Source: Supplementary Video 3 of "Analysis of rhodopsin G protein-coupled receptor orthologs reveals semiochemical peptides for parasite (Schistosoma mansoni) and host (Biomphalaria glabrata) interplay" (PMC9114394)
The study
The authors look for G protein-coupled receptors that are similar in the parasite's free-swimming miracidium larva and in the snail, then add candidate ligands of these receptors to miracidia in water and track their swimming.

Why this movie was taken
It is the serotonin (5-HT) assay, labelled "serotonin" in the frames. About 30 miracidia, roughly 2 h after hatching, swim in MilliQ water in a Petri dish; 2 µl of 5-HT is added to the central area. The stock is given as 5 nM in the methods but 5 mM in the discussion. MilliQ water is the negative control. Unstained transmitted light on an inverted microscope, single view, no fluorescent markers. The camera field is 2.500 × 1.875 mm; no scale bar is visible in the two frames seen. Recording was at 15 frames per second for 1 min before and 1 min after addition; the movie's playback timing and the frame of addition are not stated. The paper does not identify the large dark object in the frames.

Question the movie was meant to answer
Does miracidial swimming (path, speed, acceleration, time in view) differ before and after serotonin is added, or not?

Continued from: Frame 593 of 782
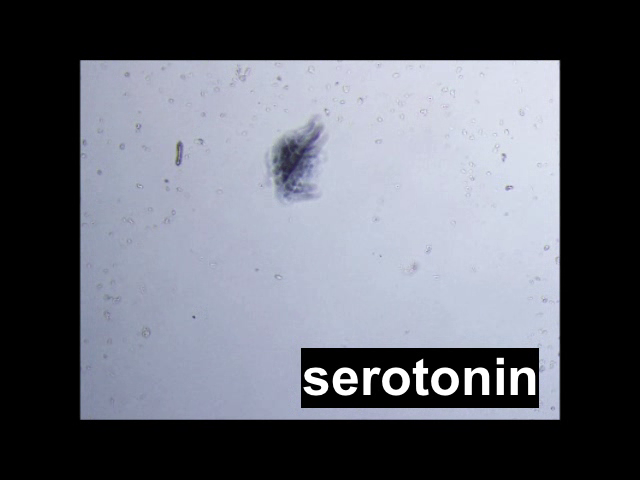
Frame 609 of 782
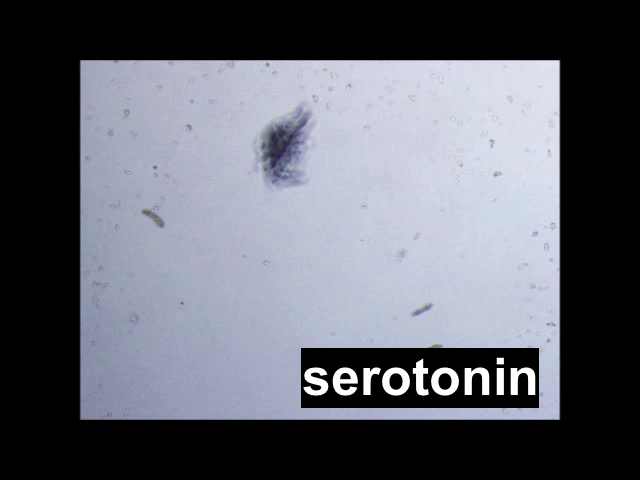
The miracidia are still active across a wide stretch of water while the dish is moved away and back, but they are fewer far from the mark. Two larvae share the view with it at frame 595, one remains at 597 and none at 599. At 601–603 one swims within about 0.25 mm of a curved, shaded boundary, and none is seen at 605. By 609 three share the field with the mark: one curved, one straight at about 0.13 mm, and one partly hidden by the label. Asymmetric body-wall contraction is probably turning the curved larva, while the straight one fits ciliary cruising.

The boundary is probably the water's edge, shaded by its sloping surface; the FMRFamide movie shows a similar shaded rim ending in open, speck-free dish. Seen now on a second side, it confirms that the larvae are confined to a pool not much larger than a few fields. Turning back at the rim could then cause repeat visits without serotonin.

The pool was there from the start, however, so its size alone cannot explain why the central view was mostly empty before delivery and busier afterwards. These moving samples give no usable speed.

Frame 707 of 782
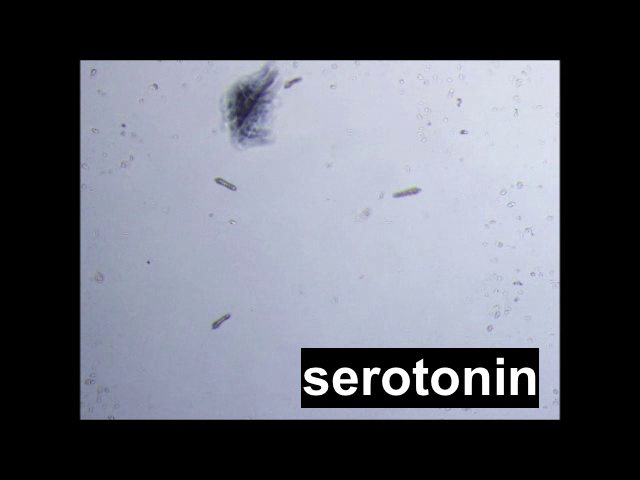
The miracidia remain common near the delivery site, arriving in bursts rather than being held there. During a last sweep of the dish four or five larvae are together at frame 611, none is seen at 621–625 beside a thin line that is probably the pool's margin, and one or two reappear as the mark returns. The view is still from about 641. Larvae then average about 2.4, with four or five at 651, 661 and 683, but the field empties or nearly so at 641–643, 657, 669 and 689–691. Four have swum in by 707.

Such swings fit animals that cross in a few frames. Tracked larvae make 0.19–0.34 mm per frame, most of them slower than the 0.35–0.40 typical before delivery and none faster. Steady thrust continues, so the lower pace looks like modest slowing rather than failing cilia.

The four at 707 lie far apart at differing angles, without a clear shared heading. Three are nearly straight and about 0.12–0.15 mm long; the fourth, beside the mark, is slightly bent and about 0.10 mm. Strongly curved bodies are now uncommon.

Bending has eased while crowding has not, so any retention no longer rests on obvious muscle contraction. Spread of the drug or desensitised receptors could explain the easing; return from the rim could sustain the traffic.

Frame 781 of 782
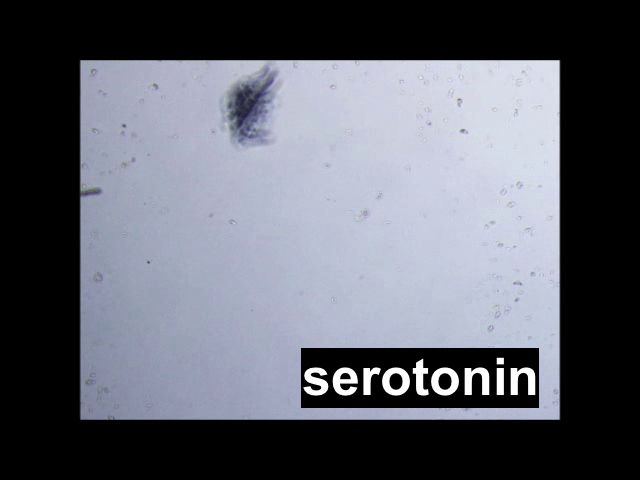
The miracidia are still swimming through the central area as the recording ends, with no sign of paralysis. With the dish still, the field is never empty at a sampled moment: about two larvae are in view on average, and five at frames 729, 739 and 741, against 0.4 before delivery.

Their bodies are almost all straight again, about 0.14 mm long, fitting ciliary cruising with only brief muscle bends. Most tracks run at about 0.2–0.3 mm per frame, below the 0.35–0.40 of the fast baseline larvae, though one slow larva was already present then. The slower pace therefore outlasts the early bending, which suggests the two need not share one cause.

Overall, the movie shows more larvae in view, lower typical speed and an early spell of curved bodies after probable serotonin delivery, and no speeding up. Slowing with accumulation resembles the response to host-snail water (PMC9589101). Other peptides in the same kind of assay also slow larvae and make them turn, perhaps non-specifically at high dose (PMC13026224), and the FMRFamide and buccalin movies likewise fill with larvae. The mechanical effect of the drop, the rim and operator choice remain alternatives, so the MilliQ control is needed to attribute the change to serotonin.

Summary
Miracidia are driven by cilia and steered by body-wall muscle, with sensory and nervous input controlling both. Times are frame numbers, because the playback is probably accelerated and its exact rate is uncertain.

Before delivery (1–223), larvae crossed the central area in about fifteen visits, nearly all brief. Most were straight-bodied and fast, at 0.35–0.40 mm per frame (about 1.3 mm/s if these frames hold the stated minute); one larva was slow, 0.13, at 107–131. The probable pipette tip appeared at 219 and was almost gone by 229, when floor specks had been pushed aside, so serotonin was probably released around 227–229, although no release was visible.

From 235 larvae were in view almost continuously. Many early bodies were curved, one hooked beside the mark at 249–251. Numbers stayed near two, up to five, through 373, 467, 593 and 781, with short gaps. Handling moved the dish at 265–275, 468–549 and 594–640 and showed the rim of a small water pool at 485 and 601. Straight cruising dominated by the end, and nothing suggested paralysis.

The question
The movie answers this partly: yes, swimming differs, but the cause is open. In still views, larvae per frame rose from 0.4 to about 2.2, and views holding at least one larva from 37% to about 95%. Individual time in view was not measured.

Typical speed was lower. Tracks followed for three or more points had medians of about 0.25 mm per frame (277–467) and 0.23 (641–781), though 0.32 at 551–593; none exceeded 0.36. Tracking favours slow animals and crowded frames can be mismatched, so the size of the slowing is uncertain. Curved bodies, absent among 38 measured before, were common at 235–390 and rare at 709–781. Acceleration was not reliably measurable.

The FMRFamide and buccalin movies show the same filling with larvae and the same swept floor, so this is not specific to serotonin among these movies. No MilliQ movie was available for comparison; in related work snail water slowed and gathered larvae significantly more than MilliQ did (PMC9589101).

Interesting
First, bending fades while slower swimming and crowding persist (235–390 against 641–781). Serotonin might act briefly on steering muscle and longer on thrust or search behaviour; in sporocysts it raises motility and lengthens the body (PMC3894222), so shortening would be unexpected. Confidence is low, since tilt mimics shortening and fast motion can lengthen the image. High-speed imaging of cilia and body shape, with serotonin receptor blockers or knockdown, would test this.

Second, baseline larvae fall into two speeds: about 0.37 mm per frame, and one at 0.13 that shared the view with a fast neighbour at 115–117. A shift in the share of slow larvae, rather than slowing of each, could produce the later average. I am confident of the two speeds but not of the shift. Following single larvae through the addition, across the whole pool, would decide it.

Third, larvae were scarce in outer water (473–483, 621–625) yet numerous near the swept patch (503, 611), though one to three were present elsewhere (509–541). This fits local gathering, with low confidence because the operator chose the view and the pool has a reflecting rim. Dyed serotonin and water drops, with density and turn rate mapped against distance, would separate chemical from flow and wall effects.

